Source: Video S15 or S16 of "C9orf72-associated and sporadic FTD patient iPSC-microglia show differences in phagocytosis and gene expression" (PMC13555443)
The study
The authors make microglia from induced pluripotent stem cells of healthy donors and of patients with behavioural variant frontotemporal dementia, either sporadic or carrying the C9orf72 hexanucleotide repeat expansion, and compare the cells' pathology, functions and gene expression.

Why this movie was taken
It is one of a set of phagocytosis assays, one per line and condition. Line Ftd_6 carries the repeat expansion. The cells are either not starved beforehand (S15) or kept 24 h without serum (S16); which is unsure. They are in serum-free medium with zymosan-coupled pH-sensitive particles (pHrodo, 62.5 µg/ml), whose red fluorescence reports particles in acidic compartments. Single panel: brightfield (grey) with red channel overlaid (orange-red), IncuCyte S3, 20x objective, every 30 min; printed clock 0 to 7 h. Scale bar 200 µm; field 0.53 x 0.40 mm.

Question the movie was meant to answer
Do these microglia take up the particles, how does the red signal behave over time, and does cell shape change?

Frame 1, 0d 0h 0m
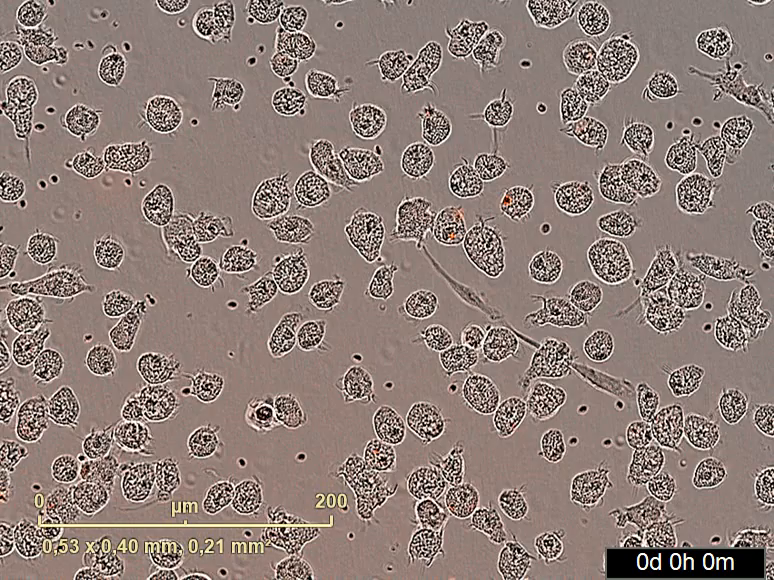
These microglia, made from the stem cells of a C9orf72 repeat carrier, are the brain's resident phagocytes, and the assay asks whether they can take up and acidify a meal. In macrophages and microglia generally, receptors such as Dectin-1 and TLR2 recognise the β-glucan-rich yeast wall of zymosan, actin drives membrane around the particle, and the sealed phagosome acidifies through the V-ATPase and by fusing with lysosomes. pHrodo brightens only in that acid, so the signal reports uptake plus acidification, not mere binding. Reduced C9orf72 protein has been linked to lysosomal defects in other work, which makes this step worth testing.

At time zero the cells are mostly unfed. Most are rounded, about 20–30 µm across and densely granular, with short spiky protrusions, probably filopodia or retraction fibres; a few are stretched into long spindles or carry a thin tail. Small dark bodies lie free between them, probably zymosan particles still outside and therefore non-fluorescent, though some could be debris. Only a handful of cells hold pHrodo signal, brightest as compact spots in two neighbours near the centre. These may be early phagosomes formed before the first scan, but autofluorescence cannot be excluded. Whether the rounding reflects serum withdrawal, recent plating or the line itself cannot be told from one frame.

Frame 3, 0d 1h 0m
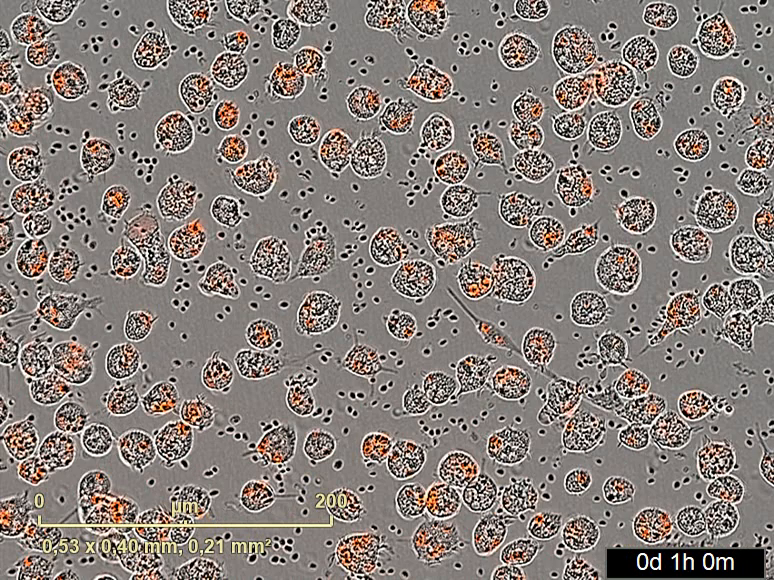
The microglia are now feeding: within 30 minutes many cells hold pHrodo signal, and by one hour most do, so this C9orf72 line can both engulf zymosan and acidify it quickly. Far more dark particles now lie between the cells, probably because they are still settling out of the medium. This supports reading the few early ones as zymosan. They stay non-fluorescent outside, as expected at neutral pH.

At 30 minutes the signal often sits in one or two patches near a cell's edge; by one hour many cells carry several spots spread through the cytoplasm. Repeated uptake, with phagosomes moving inward and fusing with lysosomes, would explain this, though engulfment itself falls between scans. Cells vary widely and some remain dark, perhaps from fewer particle encounters or slower acidification. The red background also drops, so brightness is hard to compare precisely.

Most cells look rounder with fewer spikes, but a spindle-shaped cell also contains signal, so rounding is not required for uptake.

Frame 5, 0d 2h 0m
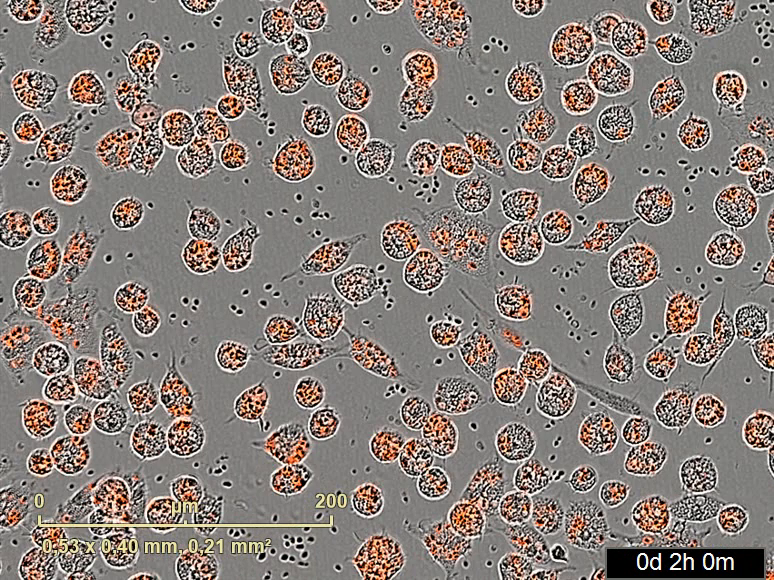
The microglia are now clearing particles faster than new ones arrive: free zymosan between the cells thins visibly by 1.5 h and further by 2 h, while pHrodo signal spreads through more of the cytoplasm in most cells. The two changes together point to continued engulfment, with phagosomes acidifying throughout the cell, although ongoing acidification of earlier meals could add signal. The signal stays in separate spots, as expected if particles remain inside individual phagolysosomes. A few cells still hold little signal, so loading remains uneven.

A minority of cells also begin to spread. A cell near the centre and several at the left flatten into broad, thin sheets that lose their bright rim, and others elongate into spindles. Integrin adhesion and actin-driven protrusion probably underlie this, triggered either by zymosan signalling or by recovery from handling. The flattened cells keep their pHrodo spots, so spreading does not require them to lose their acidic cargo. Most cells remain round.

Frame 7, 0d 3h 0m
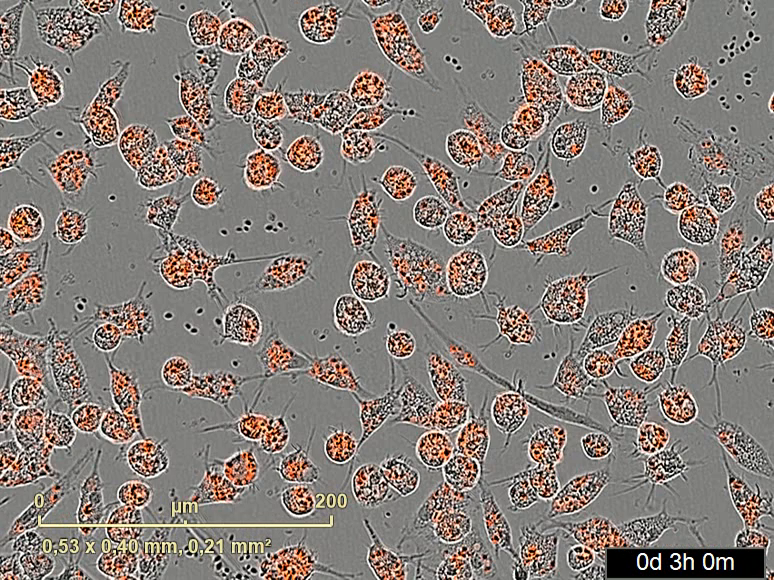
The microglia are now shifting from round to spread and polarised shapes while still holding their meal. The change begins by 2.5 h and is strongest in the next half hour: many cells flatten, lose their bright rim, become angular or spindle-shaped and send out processes, some tens of micrometres long. Fine spikes also return on many cells that stay round. Rac- and Cdc42-driven actin protrusion with new integrin adhesions probably underlies this, though some straight threads may be retraction fibres left by moving cells. In several touching pairs one cell spreads while its neighbour stays round, and both carry pHrodo, so having fed does not alone set shape.

Free zymosan falls by about two thirds between 2 and 3 h, surviving mainly as small groups in cell-free gaps, so encounter probably now limits uptake. The pHrodo area still grows by about a fifth up to 2.5 h, then levels off, with separate spots in nearly all cells. Loading therefore slows as spreading takes over, while the cargo stays acidic. Flattening also spreads the spots over more area, which makes brightness harder to compare.

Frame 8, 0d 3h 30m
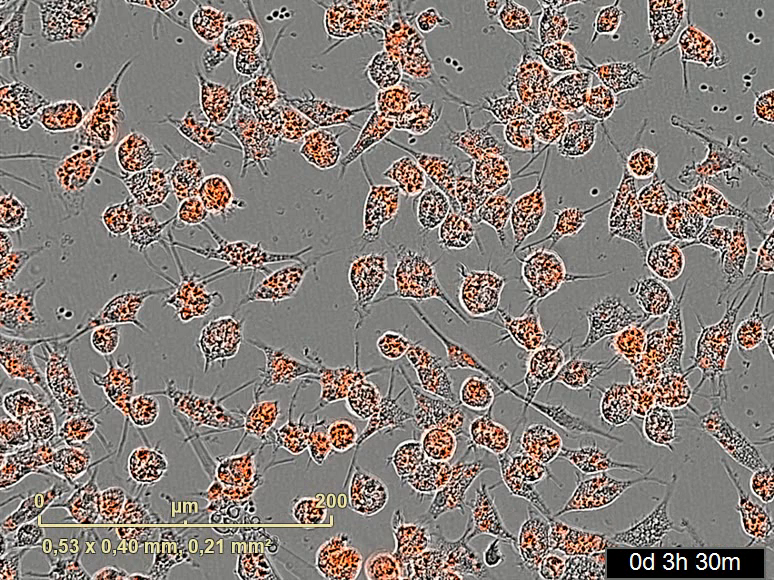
The microglia keep polarising and begin to move, and some may be foraging for the last of the meal. Near the upper right, what is probably one round cell has shifted about 25 µm toward a particle group, trailing a thin tail, and most of that group is gone. Another group vanishes from the gap left of centre, so a cell may have visited between scans. Loose particles could also have drifted, and chemotaxis cannot be told from random search here.

More round cells become pear-shaped, angular or bipolar, and a previously joined pair at the left seems to have separated into a spindle and a star-shaped cell. Spreading is not one-way: the broad flat cell near the centre now looks compact, with a long process, as expected if protrusion alternates with actomyosin contraction during migration.

At the lower left, a cluster of smooth, empty-looking bubbles now lies against loaded cells and carries no visible pHrodo. It is probably a blebbing or dying cell, though the cause is not shown. Elsewhere pHrodo persists as spots without a clear overall rise, so acidic cargo is retained while little food remains.

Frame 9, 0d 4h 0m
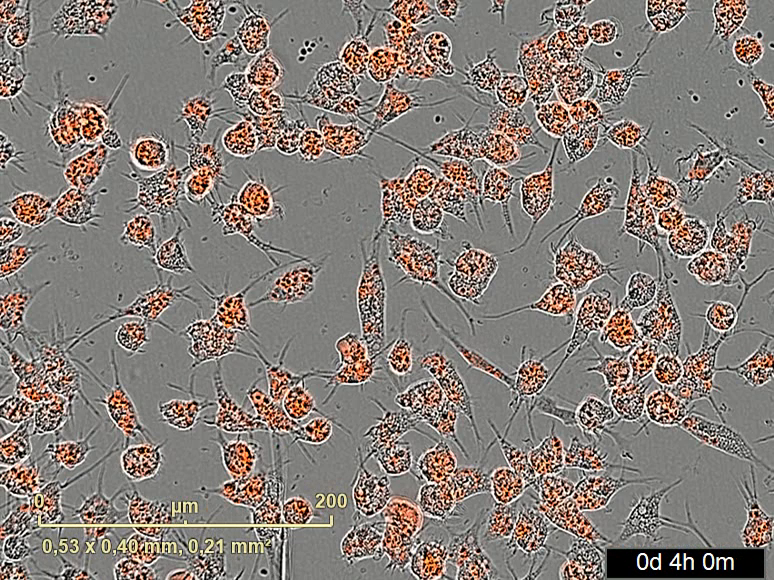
The microglia are now remodelling and rearranging more than feeding. A pear-shaped cell near the centre has probably become a spindle about 80 µm long, while at the upper left a tall spindle has pulled in to a compact shape beside its neighbour. Such opposite changes within 30 minutes fit cycles of actin protrusion and actomyosin contraction. Many cells bristle with fine spikes, and clusters re-form with different neighbours.

A small zymosan group near the top probably reappears about 30 µm away with no cell attached, so loose particles can drift and a lost group is not proof of a meal.

Two cells, one left of centre and one near the bottom, now bear smooth, granule-poor domes with diffuse rather than spotted signal, much like a dome on one weakly loaded cell between 1 and 2 h. These could be large acidic vacuoles, blebs with leaked or out-of-focus signal, or early injury; one frame cannot decide. Elsewhere pHrodo stays in spots without a clear overall rise, so most cells still retain acidic cargo.

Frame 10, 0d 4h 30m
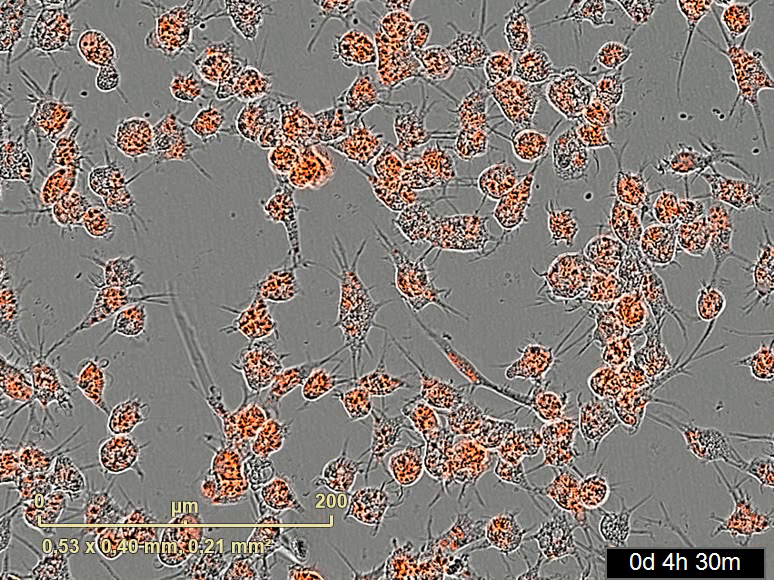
The microglia are now moving mainly relative to one another, gathering into chains and clusters and leaving wider cell-free lanes. Left of centre, cells that were scattered give way to a string linked by tapered processes, while a dense column forms at the right. Contact adhesion, mutual attraction or chance encounters between motile cells could each produce this, and 30-minute gaps make many identities uncertain.

What is probably the tall central spindle shortens and broadens into an angular cell with long spikes at both ends, again fitting alternating contraction and protrusion. The star-shaped cell at the upper right barely moves, so motility is uneven.

The small zymosan group near the top has gone, through uptake or drift, and few free particles remain. pHrodo still marks spots in nearly all cells without a clear overall rise.

Neither smooth dome remains in its former place, though a similar patch appears in a cell at the lower left. Transient domes are possible, but those cells cannot be traced confidently, so injury is not excluded.

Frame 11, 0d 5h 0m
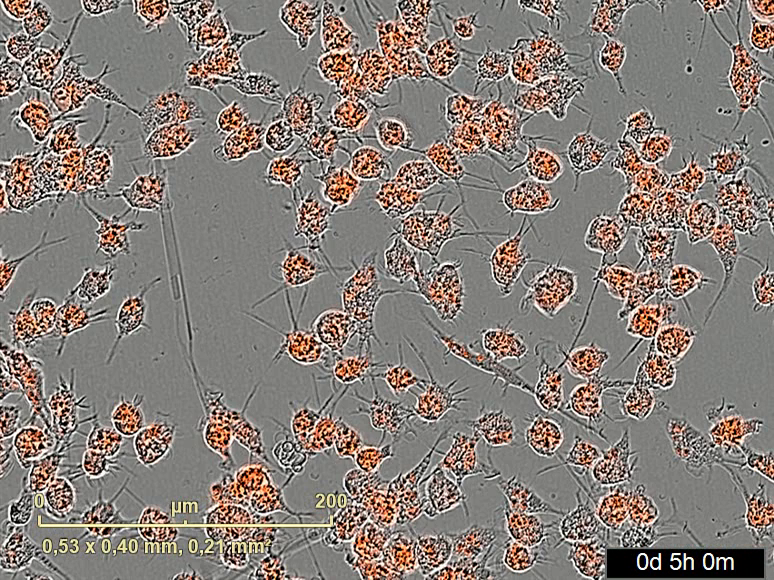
The microglia are now pulling apart as readily as they gather, so their clusters are temporary. The tight chain below the central spindle largely breaks into single cells with clear gaps, and the column at the right loosens, while denser groups form at the upper left and top centre. This argues against lasting contact adhesion and fits motile cells that meet, stick briefly and leave. At the right, a thin straight thread about 65 µm long joins two separated cells; it is probably a retraction fibre or stretched process, showing that contact can outlast separation of the bodies.

The thin central spindle stays almost in place while its pHrodo cargo spreads into separate spots along a broader shaft, so phagosomes probably move within it. Elsewhere signal remains spotted without a clear overall rise, and few free particles are left.

Left of the lower centre, a body about 20 µm across stands free and consists almost entirely of smooth bubbles, with no pHrodo. It is probably the bubbled body that lay among loaded cells at 4.5 h. A blebbing, dying cell that did not feed, or has lost its acidic cargo, fits better than a healthy cell with vacuoles, but viability is not reported. Most cells look intact.

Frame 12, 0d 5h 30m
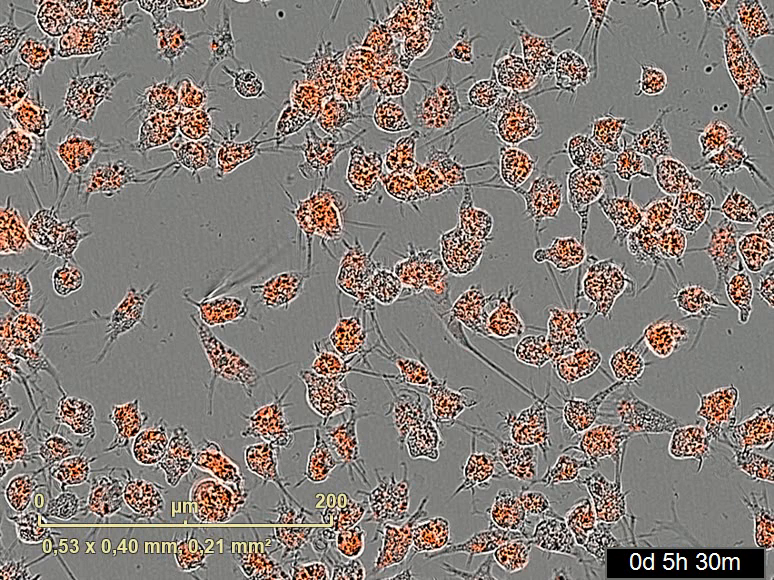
The microglia keep trading neighbours while holding their meal, and the thin central spindle probably shows how one of them moves its contents. Its shaft carried pHrodo spots along much of its length at 5 h; now it is a narrow, nearly signal-free thread, and a signal patch sits at its upper end beside a round cell. Cytoplasm and phagosomes have probably been drawn toward that end by actomyosin contraction and microtubule motors, though some signal there could belong to the neighbour.

The right-hand column splits into a compact cluster and a separate lower group, and the dense group at the far left disperses. The cell at the upper end of the long thread has probably moved about 35 µm away, drawing out a beaded tail, which favours a retraction fibre or trailing process.

pHrodo persists as spots without a clear overall rise. One cell carries a small smooth knob, but remains otherwise compact. The bubbled cell cannot be found again, so its fate stays unknown.

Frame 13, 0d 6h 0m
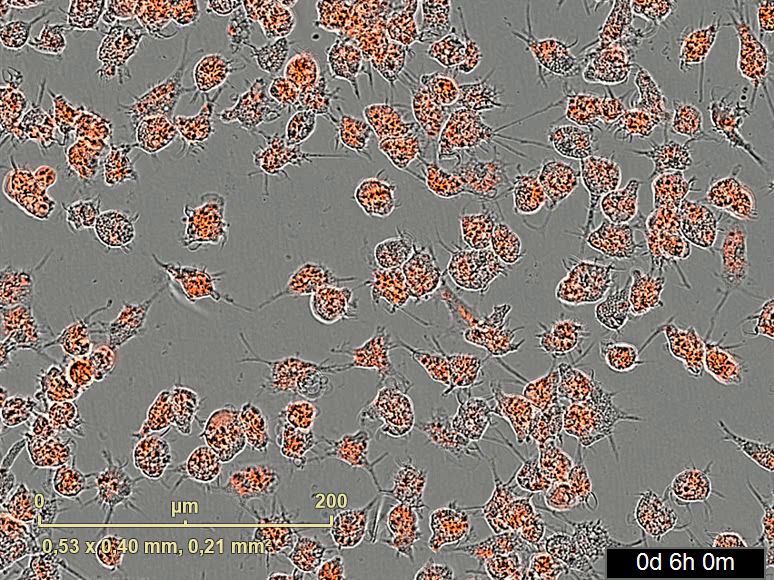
The microglia keep reshuffling around a cargo that stays acidic, and the thin central spindle again shows cargo movement. Its upper shaft, nearly empty of pHrodo at 5.5 h, now carries a string of signal toward a compact cell, so the earlier draining was not one-way. Phagosomes probably travel back and forth on microtubules, although a neighbouring cell's process lying over the shaft could look the same.

The diagonal chain at the top centre breaks up, and small groups re-form below it. One angular cell there trails a fan of straight threads from one side, probably retraction fibres or anchored processes. Wider lanes open left of centre, while a spiny, flattened cell sits against a cluster at the lower right.

Smooth, granule-poor bubbles or lobes now mark several cells, including one at the upper left with strong signal. Their recurrence makes blebbing or early injury in a minority more plausible, but large vacuoles remain possible. Most cells look intact, with spotted pHrodo and no clear overall rise.

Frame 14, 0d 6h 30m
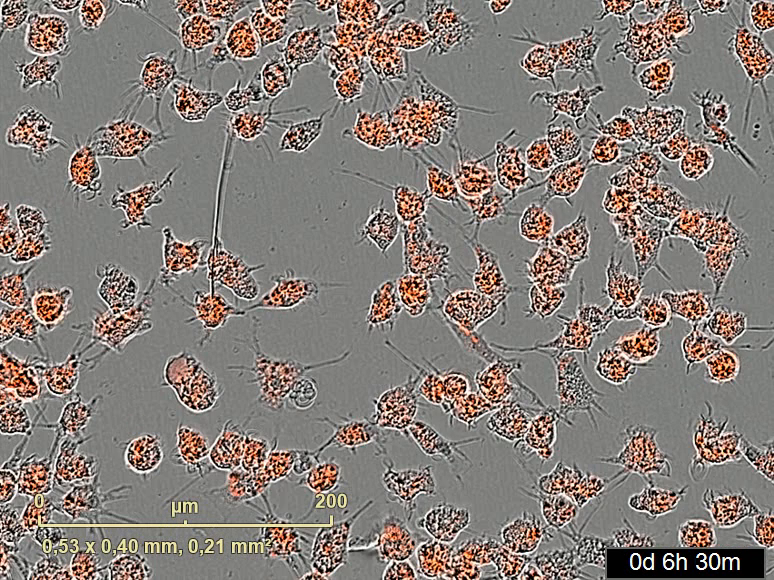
The microglia are still motile and contractile, and some are gripping a long straight strip. Left of centre, a granule-free strip about 120 µm long runs from a cell in the upper group to a small cluster below, across a lane that was open at 6 h. It looks like a tether freshly drawn out between separating bodies, but a similar smooth strip already lay in this lane at 5 h, and at 5.5 and 6 h a blurred one beside a cell here swung out of focus. One loose fibre or shed strip that cells hold is therefore more likely, though an extremely thin cell cannot be excluded. No pHrodo spots are visible along it, so nothing suggests cargo transfer.

The central spindle's signal now forms a short patch near its upper end, leaving the lower shaft pale, again consistent with moving phagosomes. At the right, cells flatten into angular shapes; one broad, spiky cell holds signal mainly along one edge.

Below the centre-left, a rounded cluster of bubbles without pHrodo sits against a spread, loaded cell. It is probably the bubbled body that stood free at 5 h, so it may be a dying cell or fragment held by the loaded cell, not part of it; engulfment is not seen. Another cell bears a smooth dome with diffuse signal. Overall pHrodo shows no clear rise.

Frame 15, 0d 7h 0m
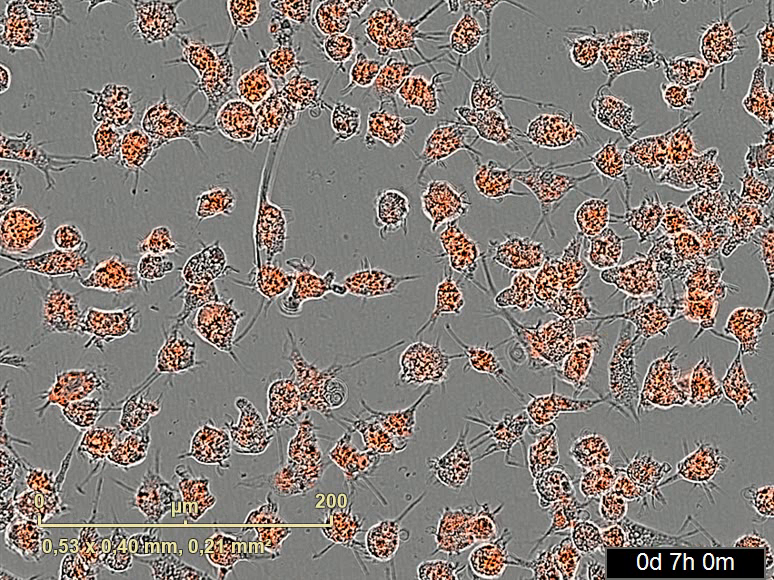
The microglia end the movie still motile and loaded with acidic cargo. The whole field has shifted by roughly 40 µm since the last scan, so only movement beyond that counts as migration.

Relative to its neighbours, a pHrodo-loaded cell beside the long strip probably climbs about 25 µm along it and stretches, as expected if the strip gives it something to adhere to; the strip itself keeps its place and its length of about 115 µm. A star-shaped cell spreads at the right among round, loaded neighbours, its straight processes reaching toward them, and the sparsely loaded flat cell below narrows into a column, so protrusion and contraction still alternate. The central spindle's shaft is now thin and nearly free of signal; its cargo has probably moved into an end, but crowding hides which cell received it.

The bubbled body still lies beside the spread, loaded cell and still carries no pHrodo, so there is no sign that it has been taken into an acidic compartment. Across seven hours, this line engulfs and acidifies zymosan early, then keeps spotted signal without a clear late rise or loss. That shows retention in acidic compartments, not whether cargo is digested.

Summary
Microglia recognise zymosan, wrap it in actin-driven membrane and acidify the sealed phagosome; pHrodo brightens only after that last step. At 0 h the C9orf72-carrier cells are mostly rounded, and only about 1 in 20 holds signal. By 30 min more than half have acidified particles, by 1 h about four fifths, and by 2 h nearly all. Free particles, abundant at 1 h, halve by 2 h and are nearly gone by 4.5 h, so the supply of food probably limits uptake more and more. The pHrodo area more than doubles between 1 and 2 h, still grows to 2.5 h, then stays level to 7 h as separate spots, as expected if phagolysosomes stay acidic.

Shape changes later than uptake. A minority of cells flatten by 1.5 to 2 h; between 2.5 and 3 h many become angular or spindle-shaped and extend processes. From 4 h the cells alternately stretch and contract, probably through actin protrusion and actomyosin contraction. They form and leave temporary clusters, sometimes keeping thin threads between them, and many end compact but spiky.

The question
The movie answers partly. Uptake with acidification is clear: almost no signal at 0 h, most cells positive at 1 h, nearly all from 2 h, while free particles disappear. Engulfment itself falls between scans. Signal over time is clear in outline: a rise to 2.5 h, then a plateau. Food shortage is not the only possible cause of the plateau, since in another movie of the set signal also levels off while many particles remain; limited capacity or a signal area that is already filled could contribute. Digestion is not tested. Shape clearly changes (0 versus 3 h, then 4–7 h), but its cause is open without a particle-free control. One movie cannot show an effect of the repeat expansion, nor of starvation, whose status here is unknown. Other work disagrees: one study found slower uptake of pH-sensitive zymosan in repeat-carrying microglia than in gene-corrected ones (PMC10121169), while another found normal uptake of synaptic material (PMC10279871).

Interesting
1. Widespread spreading lags the first feeding by about 2 h. Zymosan signalling could trigger it, or the cells could be recovering from handling. The lag is clear, its cause uncertain, since touching, loaded neighbours take different shapes, and in another movie of the set many loaded cells stay round. Test: track shape and load per cell, with particle-free and Dectin-1- or TLR2-blocked controls.

2. In the central spindle, signal spreads along the shaft at 5 h, leaves it by 5.5 h, returns at 6 h and is nearly gone at 7 h. Phagosomes may travel both ways on microtubules, a step worth comparing between lines. Confidence is moderate to low because neighbours overlap. Test: image every few seconds with a membrane marker, with and without nocodazole.

3. Two smooth structures should be kept apart. Granule-poor domes with faint or diffuse signal sit on a few cells from 1 h on and could be large, weakly acidic vacuoles or blebs. A cluster of bubbles with no pHrodo appears at 3.5 h, stands free at 5 h and, probably the same body, lies against a loaded cell from 6 to 7 h; it is probably a dying cell or fragment that a neighbour holds without visibly acidifying it. Their presence is fairly certain, their identity not. Test: dextran, a LAMP1 reporter, annexin V and a viability dye, compared with healthy lines.

